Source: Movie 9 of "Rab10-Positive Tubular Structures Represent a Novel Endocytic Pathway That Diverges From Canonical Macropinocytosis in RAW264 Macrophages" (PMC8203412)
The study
The authors film live RAW264 mouse macrophages to study macropinocytosis, the uptake of fluid by cell-surface ruffles and cups that can close into large vesicles (macropinosomes), and the place of the small GTPase Rab10 in it. In much of the study, ruffling and cup formation are driven by switching a photoactivatable Rac1 (PA-Rac1) on and off with blue light.

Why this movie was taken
It is one of a series pairing Rab10 with markers of known endocytic compartments. The cell expresses EGFP-Rab5a (green, early endocytic marker) and mCherry-Rab10 (red). Left panel: the two fluorescence channels merged. Right panel: the same merge laid over the phase-contrast image, in which macropinosomes can appear phase-bright. The caption mentions an arrow marking one compartment. Use of PA-Rac1 cycling is likely but not stated for this movie. Playback is ×80 real speed; no clock is printed and the frame interval is not given. Scale bar 10 µm.

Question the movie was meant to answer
How do Rab10 and Rab5a signals relate to each other on compartments over time, and what becomes of those compartments?

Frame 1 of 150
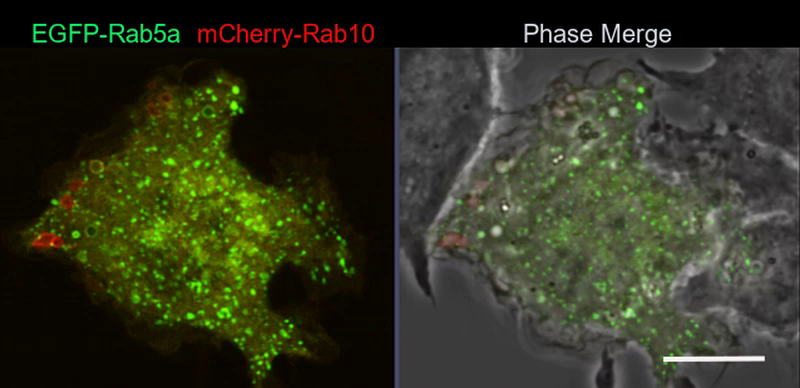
This RAW264 macrophage takes in medium by macropinocytosis: Rac1-driven actin ruffles fold into cups, which either seal into macropinosomes or fall back into the surface. In the usual pathway, Rab5a joins a vesicle around or soon after sealing, recruits effectors that raise PI3P and promote fusion with early endosomes, then gives way to Rab7 on the route to lysosomes. Rab10 is better known for exocytic and recycling traffic, so pairing it with Rab5a asks whether Rab10 compartments enter this route, and in what order the two GTPases come and go.

At the start the cell already holds compartments in several states. Rab5a marks a dense population of small early endosomes throughout the cytoplasm, along with several larger ring-shaped vacuoles. Rab10 is concentrated in a few patches near the cell margin, largely without Rab5a, probably cups or newly formed vacuoles; whether they are open or sealed cannot be told from one frame. Just inward from them, one ring carries both proteins, perhaps caught mid-exchange, while nearby phase-bright vacuoles carry mainly Rab5a. This edge-to-interior arrangement suggests Rab10 precedes Rab5a, but separate populations would look the same, so single vacuoles must be followed. Rac1 photoactivation cannot be judged here.

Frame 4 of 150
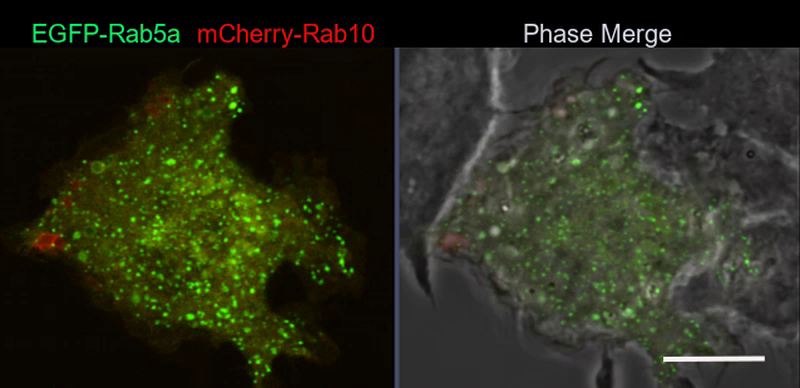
Rab10 appears to be leaving the ring inside the margin that carried both proteins: its membrane now reads mostly as Rab5a, although the vacuole is still there and phase-visible. This fits the mid-exchange guess, with Rab10 released as the vacuole takes on early-endosome identity, probably by GTP hydrolysis and extraction from the membrane or by budding of Rab10-rich carriers. It is one vacuole over a short interval, so it supports the order Rab10 then Rab5a without proving it.

The two small Rab10 patches farther along the same edge have faded without gaining obvious Rab5a, so not every Rab10 compartment visibly passes to Rab5a; these may be cups that collapsed. The Rab10 structure at the cell's pointed tip stays strongly labelled but changes from a flat lens to a fuller shape, as a remodelling cup or vacuole would. Several Rab5a rings also dim, but a focus shift could explain that and some of the patch fading.

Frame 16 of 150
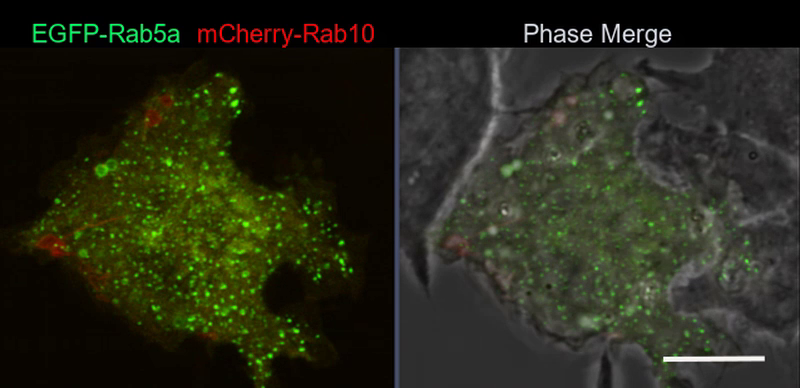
The Rab10 compartment at the pointed tip now sends Rab10 membrane inward as a tubule instead of visibly acquiring Rab5a. A thin, nearly straight process appears abruptly, lengthens to roughly 6 µm, then holds its reach as it fades; a shorter one forms beside it. Rab5a is not evident along either tubule. Such a straight course toward the cell centre suggests pulling along microtubules, probably by dynein, with Rab10 effectors such as EHBP1 or MICAL-L1 helping to shape the membrane. Whether the parent is an open cup or a sealed vacuole remains unclear, so the tubule could carry membrane from either.

Elsewhere, the vacuole that lost Rab10 gains a brighter Rab5a coat and sits against a second Rab5a ring without merging, consistent with early-endosome maturation. Rab10 also gathers into two rounder compartments at the upper margin and a new, fold-like patch along the lower edge. Rab10 membrane therefore seems to have at least two fates: handoff to Rab5a, or tubulation without it.

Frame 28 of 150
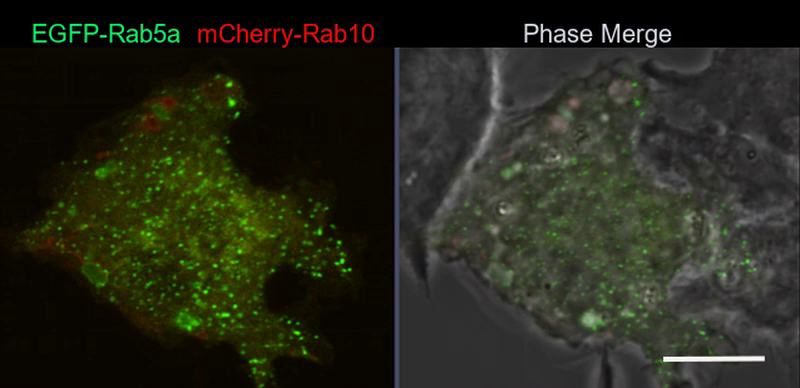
Folded Rab10 membrane at the lower margin gives way to a Rab5a-lined vacuole. Two phase-visible Rab10 folds thin first; then a fine angular outline carrying both proteins traces their site, and in the next image that outline encloses a phase-visible body roughly 2.5 µm across, now mainly Rab5a at its rim. The brief mixed stage makes this a probable second Rab10-to-Rab5a handoff. The Rab10 strand along its inner rim leads back to the tip compartment, whose shorter tubule had been growing this way. The tip compartment loses most of its Rab10 as the vacuole fills, so membrane transfer or fusion through that link is possible, as is separate collapse of the tip compartment. Tubulation and Rab5a acquisition need not be alternative fates.

Farther along this edge, a Rab5a vacuole brightens and becomes irregular, probably by gaining endosomal membrane, while Rab10 persists beside it at the margin. The two upper Rab10 compartments persist, now with a Rab5a-positive structure between them, so Rab10 release is not synchronised across the cell. At the upper end a larger phase-visible vacuole takes on a faint Rab10 tint. The long tubule is reduced to a faint, broken remnant that partly overlaps Rab5a structures.

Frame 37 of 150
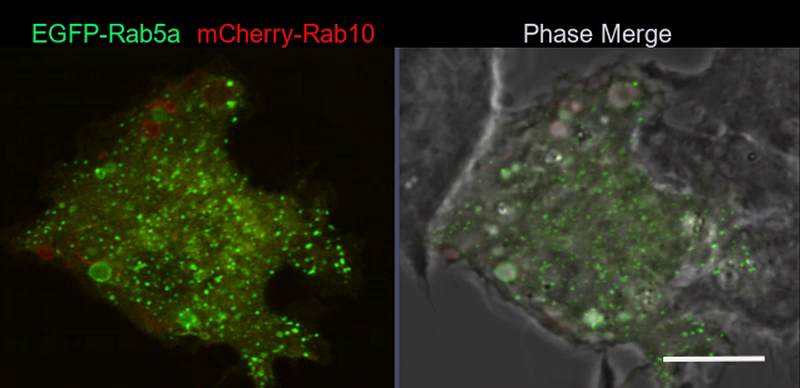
The new Rab5a vacuole inside the lower margin matures by rounding up and shedding membrane. Its angular outline becomes an almost circular ring about 2 µm wide with a more even, brighter Rab5a coat. Meanwhile, fine tubules radiate from it toward the cell centre and are largely gone by the end, leaving puncta nearby, including one rich in Rab10. Tubulation probably removes excess folded membrane while fluid is retained, letting the vacuole become spherical. Some tubules carry mixed signal and one is mainly Rab5a, so unlike the earlier tip tubules, these are not purely Rab10 carriers; scission itself is not resolved. The Rab10 strand toward the tip still touches its rim.

At the pointed tip, Rab10 gathers on a separate compact, phase-visible compartment closer to the margin than the one that was lost. It is probably a new cup, so it does not tell us whether the old one fused with the vacuole. Beside the irregular Rab5a vacuole, a marginal Rab10 structure becomes a small ring with a thin process and mixed signal, possibly beginning to gain Rab5a. The upper Rab10 compartments still hold their Rab10.

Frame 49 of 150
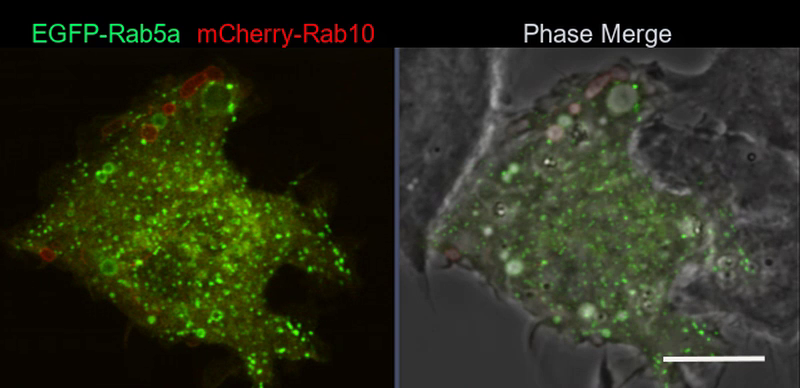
The small mixed ring at the lower margin completes a handoff: over several successive images its rim goes from mixed to bright Rab5a without moving, and its Rab10 signal no longer stands out. This gradual change supports the earlier guess. The largest vacuole, at the upper end of the cell, appears to make the same change: it stays in place and phase-visible while its faint Rab10 tint gives way to a Rab5a rim. That switch falls between the last two images, when the picture also becomes brighter and sharper, so its exact timing is uncertain.

Beside the large vacuole, the margin builds a new elongated Rab10 compartment that ends as two adjoining lobes without evident Rab5a, probably a folding cup. Old and new compartments thus sit side by side at different stages. The round vacuole near the lower margin shrinks slightly and loses Rab5a brightness, perhaps as membrane and fluid leave or Rab5a starts to dissociate. Inward of it, a fine Rab10 strand lies alongside elongated Rab5a endosomes, consistent with tubular traffic, though its origin is unresolved. The irregular vacuole also dims but remains phase-bright. The paired upper compartments still retain Rab10.

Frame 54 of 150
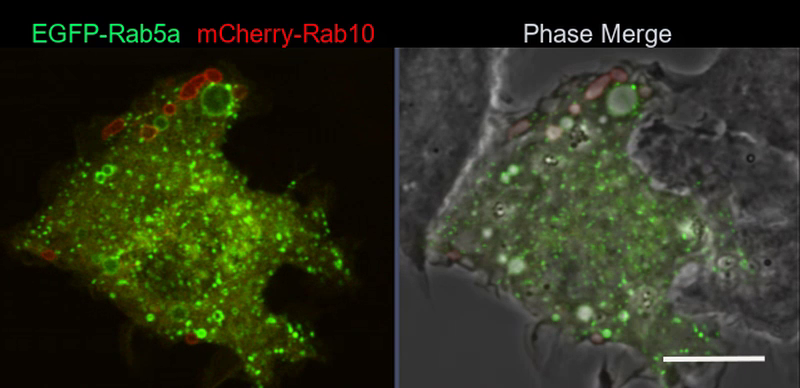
One of the two long-lived upper Rab10 compartments now appears to enter the handoff. The larger, inner one changes from a round Rab10 ring to an angular outline, and its rim then becomes mixed as Rab5a joins while Rab10 is still present. The order of shape change first, then mixed rim, recalls the lower-margin vacuole, which was angular before it rounded up; slack membrane may be a feature of this stage, or tubules may be pulling on it. Its smaller partner stays round and Rab10-rich, so each compartment probably keeps its own clock.

The large upper vacuole now carries a brighter, more continuous Rab5a rim, supporting its earlier handoff, though sharper focus in the last frame contributes. The margin keeps supplying Rab10 membrane: a faint elongated compartment farther along the upper edge becomes well defined, and a small patch forms at the lower edge beside a Rab5a vacuole. The two-lobed compartment shows no clear Rab5a rim yet.

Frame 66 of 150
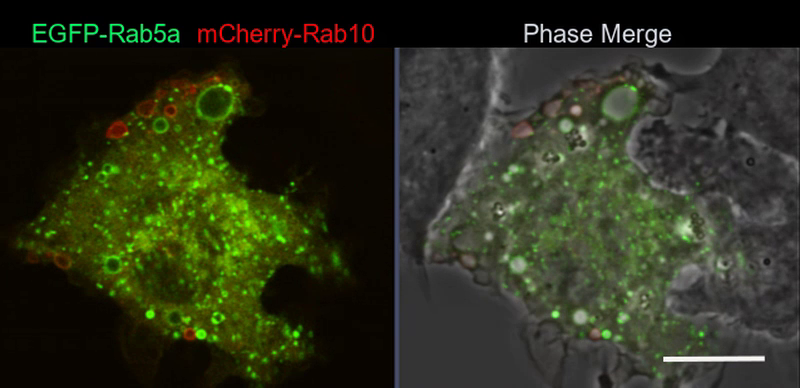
The large two-lobed Rab10 compartment at the upper margin collapses without becoming a Rab5a vacuole. It holds its shape for most of the interval, then rapidly breaks into small Rab10 patches along the edge, and its phase-visible body goes too. This favours an open or incompletely sealed cup that fell back into the surface, so Rab10 alone does not commit a compartment to Rab5a.

The inner compartment with the mixed rim follows another course: it shrinks steadily to a tiny ring and is then lost. I read it as entering a handoff, but it yields no lasting Rab5a vacuole. Gradual shrinkage suggests membrane and fluid leaving, perhaps through tubules, although drift out of focus is possible. The Rab5a ring beside it persists, and fusion between them is not seen.

Its smaller Rab10 partner survives, while new Rab10 rings form beside it and near the pointed tip. The round lower vacuole regains a crisp Rab5a rim, weakening my suggestion of Rab5a dissociation.

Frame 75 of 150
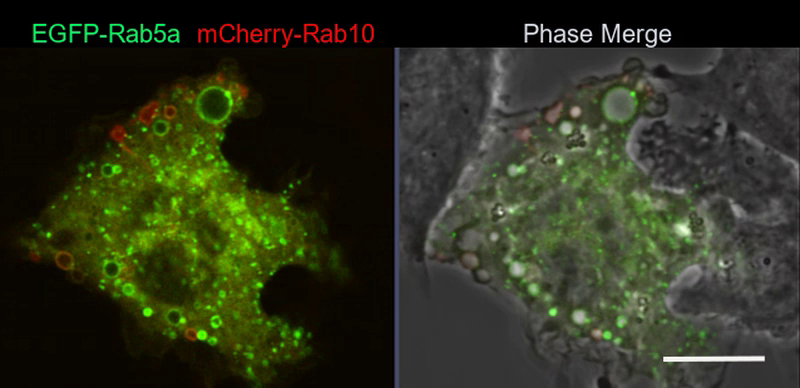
The Rab10 compartment on the upper margin, nearer the pointed tip, is remodelled by tubulation. It begins angular, becomes more compact, and extends a thin Rab10 process inward; this starts as a short spur and becomes a strand of roughly 4 µm by the end. The parent shrinks as the strand grows, so the tubule probably carries membrane away, drawn along microtubules as proposed for the tip tubules. A Rab5a punctum sits against the parent throughout, but no Rab5a rim forms, so tubulation can precede any handoff.

The first vacuole seen to convert now appears to fuse with the Rab5a neighbour it has long touched. Two phase-bright bodies about 0.7 µm wide become one of about 1 µm within a single Rab5a ring, between one image and the next. This is probably homotypic early-endosome fusion, which Rab5 effectors such as EEA1 promote. A bright Rab5a spot already attached to the pair stays on the merged vacuole. Near the lower margin, a new phase-bright Rab5a vacuole appears without an evident Rab10 precursor. Just inside the tip, a broad phase-visible body is becoming distinct that carries neither protein. The tip's Rab10 ring becomes rounder with a slightly mixed rim, perhaps beginning a handoff, while the large Rab5a vacuole is stable.

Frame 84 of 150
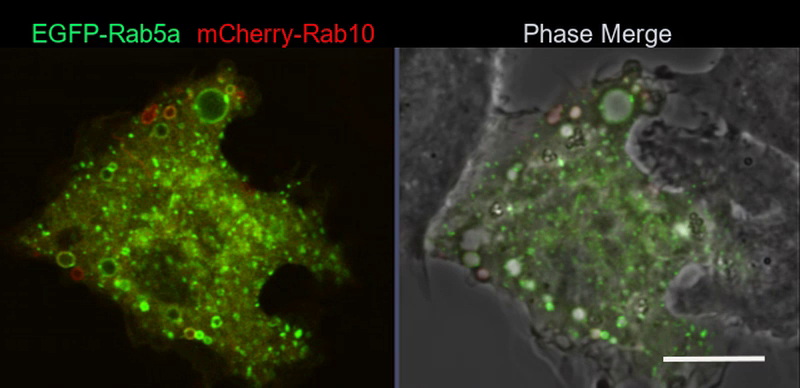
Two Rab10 vacuoles now move into the Rab5a stage while keeping their shape. The ring near the pointed tip goes from mostly Rab10 to a mixed, then Rab5a-rich rim over several frames, supporting the handoff suspected earlier. The small Rab10 ring at the lower margin also becomes mixed. The gradual overlap suggests Rab5a is recruited before Rab10 has fully left, rather than the vacuole being replaced by another. A small mixed ring also appears beside the large Rab5a vacuole. On some older vacuoles, including the recently fused one, Rab5a begins to thin while their phase-bright bodies persist.

The tubulating compartment on the upper margin has a different fate: its Rab10-rich body fades abruptly and its phase-visible body goes too, without a Rab5a rim forming. Its tubule reaches about 6 µm, outlasts the parent, then fades. Membrane probably drained partly into the tubule, but collapse of an open cup into the surface would also fit, and scission is not resolved.

Next to the tip ring, another compartment gains Rab10, while the broad body just inside the tip stays empty of both proteins. Of the paired upper Rab10 compartments, the outer still lacks a Rab5a rim; the smaller inner one gains a little.

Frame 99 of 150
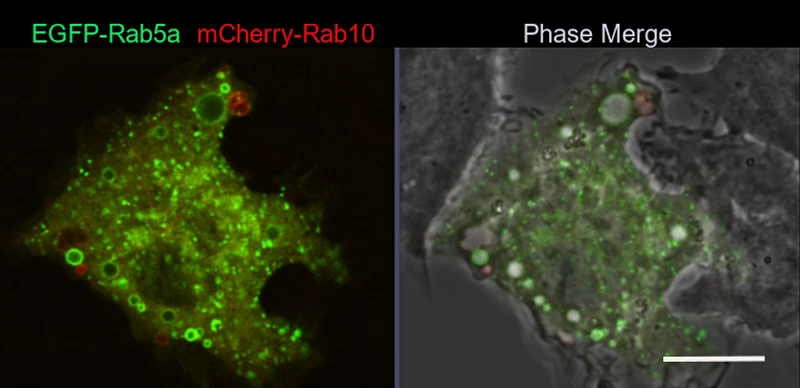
Three vacuoles complete the exchange from Rab10 to Rab5a: the ring near the pointed tip, the small ring at the lower margin and the one beside the large Rab5a vacuole. Each goes from a mixed rim to a bright, mainly Rab5a rim while remaining traceable. Rab5a roughly doubles on the tip ring, which stays about 1.4 µm across, so the exchange needs no large loss of membrane or fluid. Its Rab10 neighbour stays unconverted. The large vacuole, converted much earlier, moves the other way: its Rab5a rim weakens while its body stays phase-visible, so Rab5a leaves older vacuoles as it joins newer ones.

The paired upper compartments instead disappear. The outer one flattens and fades first; the inner one shrinks to a spot and is then lost, along with its phase-visible body. Collapse of an open cup fits the outer one best; draining through tubules could explain the inner one. The inner rim was mixed until it shrank away, so a little Rab5a may not guarantee survival.

Next to the large Rab5a vacuole, the margin assembles a lobed, phase-visible Rab10 compartment, probably a folding cup. Fainter Rab10 also appears at the lower edge and, at the very end, on the broad unlabelled body inside the tip, so supply continues.

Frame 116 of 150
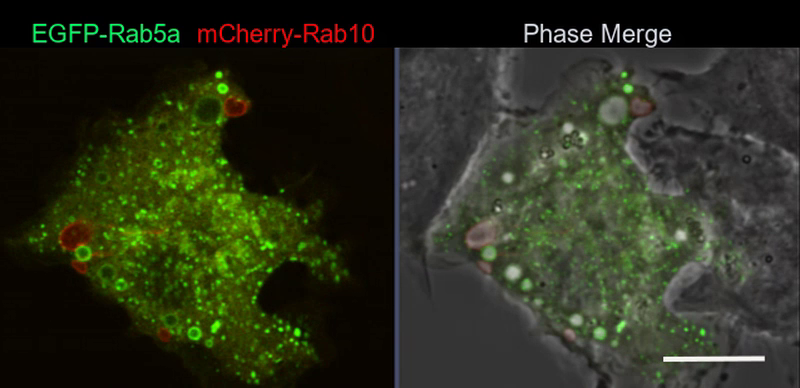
The compartment at the pointed tip now loads heavily with Rab10 and then tubulates. It had stood phase-visible without either protein, so Rab10 is recruited or delivered to a cup or vacuole that already exists instead of marking its assembly. Rab10 builds up steadily while the outline is irregular. Late in the interval, thin Rab10 strands reach toward the cell centre, the longest about 7 µm; a shorter one beside the touching Rab5a vacuole could come from this body or from the small Rab10 compartment at the margin. The tip body then looks more compact. As at the other tubulating compartments, removal of slack membrane would explain this. No Rab5a rim forms, although a converted Rab5a vacuole touches it, so contact alone does not bring on the exchange.

At the upper margin, the lobed Rab10 compartment simplifies into a single ring with a pointed outer end, consistent with a folding cup opening out or nearing closure. The large Rab5a vacuole beside it and several older ones keep losing Rab5a but stay phase-visible, while the vacuole converted recently at the tip holds its bright rim until the last image. Defocus or bleaching alone would not separate them by age, so the older ones may be moving toward a Rab7 stage.

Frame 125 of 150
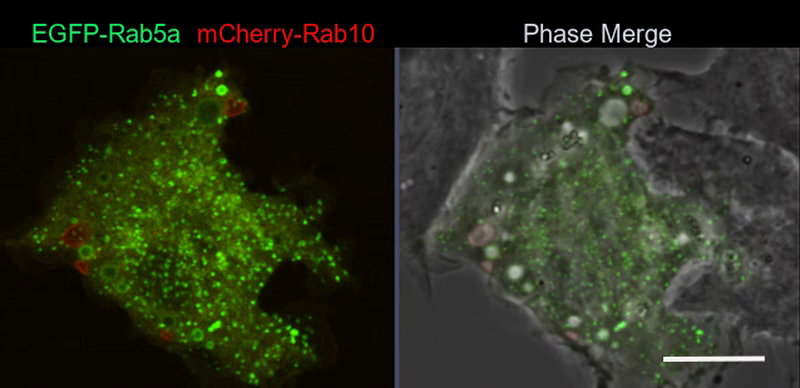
The tip compartment's tubulation episode is ending. Its long inward Rab10 strand breaks up and fades over several frames, while the shorter strand beside the touching Rab5a vacuole lasts slightly longer before it too is nearly gone. That second strand runs under the Rab5a vacuole toward the small Rab10 compartment at the margin as well as the tip body, so its parent is not settled. The tip body is now smaller, dimmer and irregular but still phase-visible, consistent with membrane drained into tubules. A few Rab5a puncta lie on or over it, perhaps docking endosomes, but no continuous rim forms.

The upper Rab10 ring also shrinks and dims without gaining Rab5a. Rab5a weakens on the converted vacuoles near the tip and lower margin while their phase-visible bodies remain and many small endosomes stay bright. The small converted ring beside the large vacuole keeps its full Rab5a coat, so vacuoles that converted together release it at different times. Puncta now sharp over the nuclear region suggest a focal shift that could add to the dimming.

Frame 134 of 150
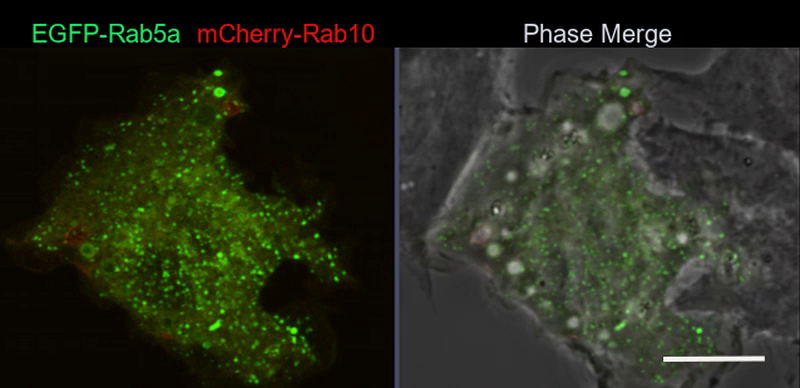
The remaining Rab10 compartments are winding down without passing to Rab5a. The small one at the margin beside the tip's converted vacuole keeps its wedge shape for most of the interval, then flattens to a faint trace at the end and its phase-visible body is largely lost, as expected if an open cup falls back into the surface. The tip body and the upper compartment dim and shrink more gradually while remaining visible in phase; neither gains a continuous Rab5a rim. No new long tubule is evident, so the tip body may be finishing its drainage or slowly collapsing.

Several converted vacuoles, including the large upper one and those inside the lower margin, have little Rab5a left yet persist as phase-visible bodies. The bright Rab5a ring near the upper end stays strong, so bleaching alone is an unlikely cause. Rab5a release toward a later stage is probable, though Rab7 is not labelled and the last frame is softer.

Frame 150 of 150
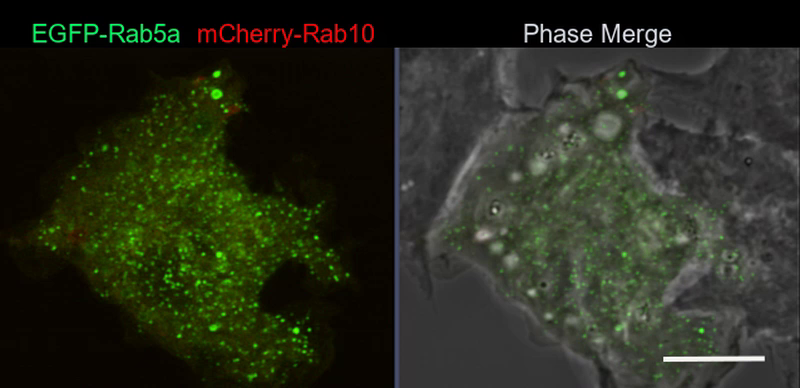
The converted vacuole beside the tip now loses its Rab5a coat. Its rim dims gradually and no distinct ring remains at the end, although a smaller phase-visible body persists there. The large upper vacuole likewise remains without an obvious Rab5a rim, while small endosomes and the bright Rab5a ring near the upper end stay labelled. Rab5a is probably released as these vacuoles mature, though a late focus shift may contribute.

The last Rab10 compartments regress without gaining a Rab5a rim. The tip body contracts to a compact phase-bright remnant with faint Rab10, and the upper one shrinks to a marginal patch as its phase-visible body is largely lost. Membrane drainage or cup collapse fits either. A faint new Rab10 patch at the upper edge hints at continued supply.

Across the movie, Rab10 usually precedes Rab5a on vacuoles that convert, with brief overlap, but many Rab10 compartments tubulate or collapse first. Without a sealing or Rab7 marker, neither closure nor the later destination can be settled.

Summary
This macrophage repeatedly builds Rab10-positive cups or vacuoles at its margin, and only some become Rab5a-positive vacuoles. Real times cannot be given without the frame interval, so I use frame numbers; each acquired image fills about three frames. In frames 1–4 a vacuole loses Rab10 while keeping Rab5a, and it later appears to fuse with a Rab5a neighbour (about 69). At the lower margin, Rab10 folds pass through a mixed outline to a Rab5a vacuole (14–32) that rounds up as tubules leave it. A small ring nearby converts by 47, the largest vacuole by about 49–54, and three smaller ones through mixed rims around 76–99.

Other Rab10 compartments never gain a lasting Rab5a rim. A two-lobed one collapses at about frame 60–66, others extend inward tubules (7–28, 69–84, 111–125), and the last shrink by 150. Converted vacuoles then lose Rab5a but stay phase-visible, the older ones from about 76–84. Rab5a probably recruits early-endosomal machinery, whereas Rab10 marks a less committed membrane that can mature, drain through tubules or probably fall back into the surface.

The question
The movie answers this partly. On vacuoles that can be followed, Rab10 comes first, overlaps briefly with Rab5a, then leaves. The best evidence is the small lower ring (32–47) and the mixed rims near the tip and lower margin (76–99). Rab5a is in turn transient on these vacuoles. Most strongly Rab10-positive compartments lack a Rab5a rim.

The order is not a fixed sequence. Many Rab10 compartments collapse, tubulate or shrink without converting, and two mixed rings shrank and vanished (54–66, 84–97). One Rab5a vacuole appeared without a visible Rab10 precursor (66–75). A broad phase-visible body at the tip held neither protein for roughly 25 frames before it gained Rab10 (from about 100). A focal change near 116 and softer last images blur late timings. Sealing, tubule scission and the final destination remain unknown, as does any dependence on Rac1 switching.

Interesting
1. Vacuoles that convert together keep Rab5a for different times. The tip ring (about 1.4 µm) and the ring beside the large vacuole (about 0.7 µm) both convert around 79–99; by 125 the first has lost about 40% of its peak rim signal, while the second stays bright to 150. Size or repeated endosome fusion could set Rab5a residence. Fairly sure of the difference, though focus contributes late. Test with z-stacks, a Rab7 marker and a PI3P probe.

2. Rab10 can load onto a compartment that already exists. The tip body is visible in phase and dark in both channels until about 97, then fills with Rab10 and tubulates while touching a Rab5a vacuole, without gaining a Rab5a rim. A local state, such as sealing or phosphoinositide composition, may decide which Rab is recruited. Sure of the order, unsure of the cause. Test with a membrane-impermeant dye pulse and a PI(4,5)P2 sensor.

3. Straight tubules run inward from both converting and non-converting compartments, and parents often become compact or shrink. Companion movies of the study show such Rab10 tubules extending along microtubules and carrying EHBP1 and EHD1. They may retrieve slack membrane, helping vacuoles round up or aborted ones drain. Sure of the tubules, less so of their function. Test by depleting EHBP1 or EHD1 and measuring vacuole area and survival.

